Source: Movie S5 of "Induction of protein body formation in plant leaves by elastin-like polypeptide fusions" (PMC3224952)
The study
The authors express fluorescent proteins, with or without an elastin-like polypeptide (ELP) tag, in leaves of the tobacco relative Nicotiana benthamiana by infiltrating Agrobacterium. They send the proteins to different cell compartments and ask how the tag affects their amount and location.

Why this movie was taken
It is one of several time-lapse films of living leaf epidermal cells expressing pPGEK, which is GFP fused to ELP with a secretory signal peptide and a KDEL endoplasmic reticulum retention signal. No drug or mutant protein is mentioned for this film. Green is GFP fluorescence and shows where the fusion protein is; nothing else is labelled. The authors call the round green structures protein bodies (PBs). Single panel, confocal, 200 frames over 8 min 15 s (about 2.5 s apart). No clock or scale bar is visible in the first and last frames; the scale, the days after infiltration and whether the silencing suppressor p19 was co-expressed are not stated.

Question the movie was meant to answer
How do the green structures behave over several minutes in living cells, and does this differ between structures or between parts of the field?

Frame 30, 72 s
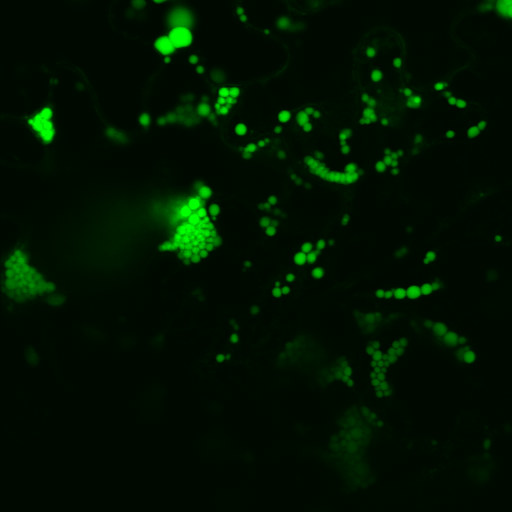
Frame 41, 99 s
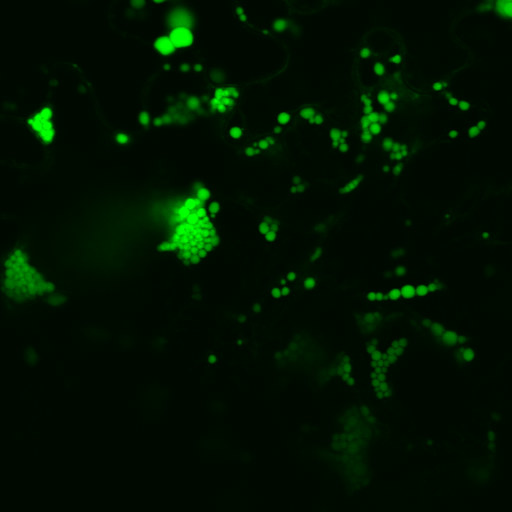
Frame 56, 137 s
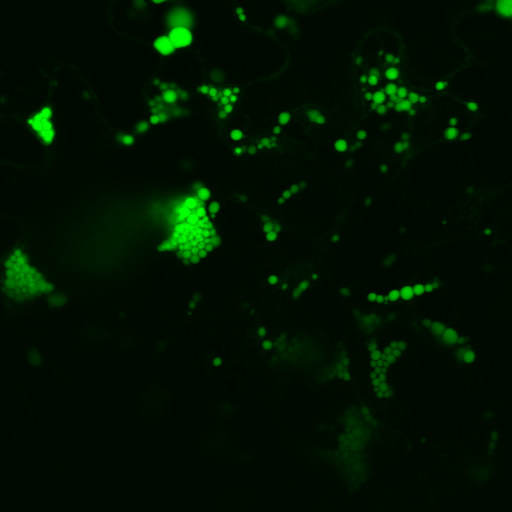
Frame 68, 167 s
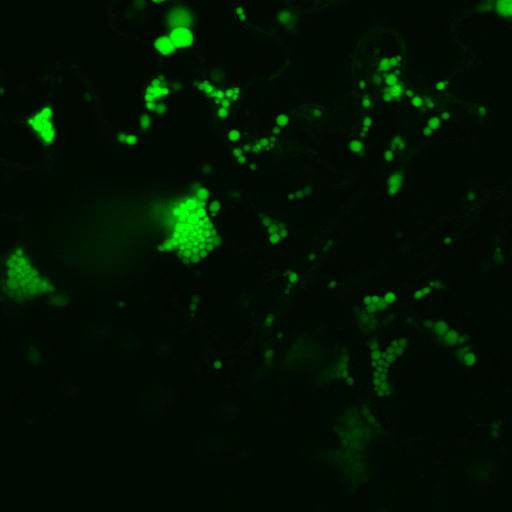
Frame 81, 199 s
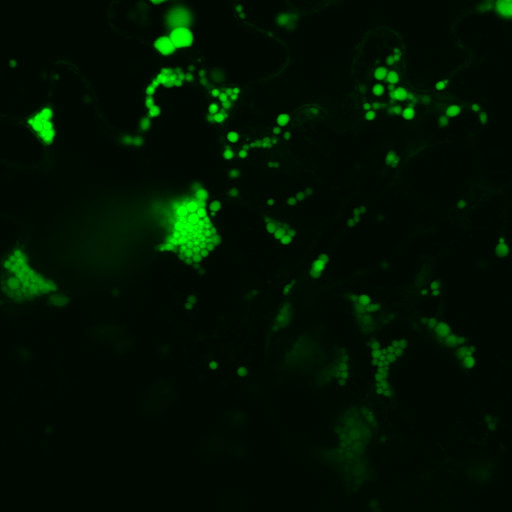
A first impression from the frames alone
A resting cluster builds up from about three bodies to about a dozen. Seen: a loose open group at 0-55 s tightens to about three clear bodies by 97 s. It then stays in place and gains members: a small triangle by 127-154 s, a larger one by 182-254 s, and roughly a dozen packed bodies late on, with larger bodies at one end and smaller, dimmer ones at the other. The notes treat still clusters mainly as things that hold or fray, but here one seems to assemble in an otherwise empty area. Inference: a local tether or cytoplasmic pocket captures passing protein bodies one at a time, so this may be how dense clusters begin. Members could instead rise into focus from a cluster already present below.

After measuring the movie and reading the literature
A resting cluster that mostly drifts into focus
A small clump of fluorescent protein bodies seems to grow from three to about a dozen members, but all nine newcomers we could follow brightened slowly at one edge, which fits a tilted clump drifting into the thin imaged slice better than capture of passing bodies, although without depth images this is not proven.

The test that would settle this, a z-stack of the same cell over time, does not exist. What follows concerns one cluster in one film.

Protein bodies in these leaf cells are round stores of GFP-ELP that ride the actomyosin system and are mostly found clustered. The first reader saw a small cluster grow from three bodies to about a dozen in place, and suggested that a tether captures passing bodies.

The visible growth is real: the connected object expands about threefold, while four other resting islands in the film stay level and a fifth is erratic. It is not stationary. It travels about 29 px in two slides.

The way members appear speaks against capture in the plane. From frame 38, nine of nine tracked newcomers began dim (30-51) along one rim and took 10-32 frames to reach half their rise; at three sites where bodies visibly arrived in the plane, 42-85% of the rise came in a single frame. For six of nine the rise was small, so timing is rough. While the cluster hardly moved, rim bodies brightened 29-46% and others 16% at most. Eight members kept their arrangement to 1.1-1.3 px. One newcomer is very probably a starting member that had faded.

I therefore favour a tilted, already packed group sliding and tipping into the focal plane, at about 70%. Three results weaken it. In the paper's z-stack, focus alone raised one island's count only from 22 to 29 in 1.5 um, much less than the growth here. Signal beyond neighbour halo was clear before birth at only four of nine sites, and one body rose from near-dark. One dim body faded beside the rim, as if joining from another depth. True delivery from depth, with retention, keeps about 20%.

In-plane docking does happen. One large body parked beside the cluster for about 47 s and was then drawn off; one or two small ones lodged in the last frames. These are too late and too few to explain the growth.

In four other time-lapse films, two of them motility-inhibited, none of nine chosen islands built up in this way.

The caption already notes still and moving bodies and bodies leaving the confocal plane. The nearest opened paper shows chains at another depth linking groups that look separate. Seen: local growth with slow dim births at one rim. Untested: tilt, total number, tether and cause of movement. The finding is most likely an effect of single-plane imaging and is no evidence for how clusters begin.

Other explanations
1. Bodies delivered from another depth and retained, a true accretion (about 20%). For: slow brightening fits arrival from depth as well as it fits a moving cluster; track 30 rises from near-dark; track 37 fades beside the rim; the loose group fades near where later bodies emerge; S2 focus change alone gives too small a gain. Against: near-rigid joint movement; 1 of 9 is an old member.

2. In-plane capture of passing bodies by a tether, as first proposed (about 7% as main cause). For: one large body parked from about frame 173 to 192, and one or two small bodies lodged at frames 193-200. Against: the large one left along a strand at frames 193-198 after about 47 s; 0 of 9 rim births showed a fast bright arrival. At 2.5 s per frame a very fast approach could be missed, but it would still arrive bright.

3. Whole-field focus, bleaching or gain change (about 2%). Against: background and four other islands steady.

4. New bodies forming in place from the ER (about 1%). Against: one-rim location, rise in step with movement. Not tested directly.

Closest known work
Nearest opened: PMC4876836 (passages). Same: ELP, hydrophobin and Zera bodies cluster within ER-continuous membrane, and a chain of bodies in a different focal plane links groups that look separate in one plane (its Figure 5M-O text, hydrophobin bodies); bodies are proposed to move with the ER. Differs: no time course of one cluster growing. Left as new: only an unproved possibility that a resting cluster accretes bodies from another depth.

PMC3224952 (source; opened): same material, clusters, stop-and-go motion, loss from the confocal plane; no account of cluster build-up found.

PMC3659085 (opened, passages): clusters in stable transgenic tobacco; passages returned did not describe assembly.

PMC13680970 (abstract only, not opened): organelle movement can indirectly affect other organelles.

PMC5853478 (abstract only, not opened): ER-Golgi tethering, an analogy only.

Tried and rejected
Back-tracing each birth through all detections found no path for the nine births, but it also found none for the two in-plane controls, so it failed its positive control and is not counted; the rise-time test replaced it. Phase correlation on the upper wall box was unusable. The automatic island survey returned no output, so hand-chosen boxes were used. Whole-field drift was rejected. Fusion of starting bodies at frames 83-87 was rejected: the third is displaced, dims and reappears. Track breaks 7 to 36 and 14 to 39 are treated as relabelling, by inference.

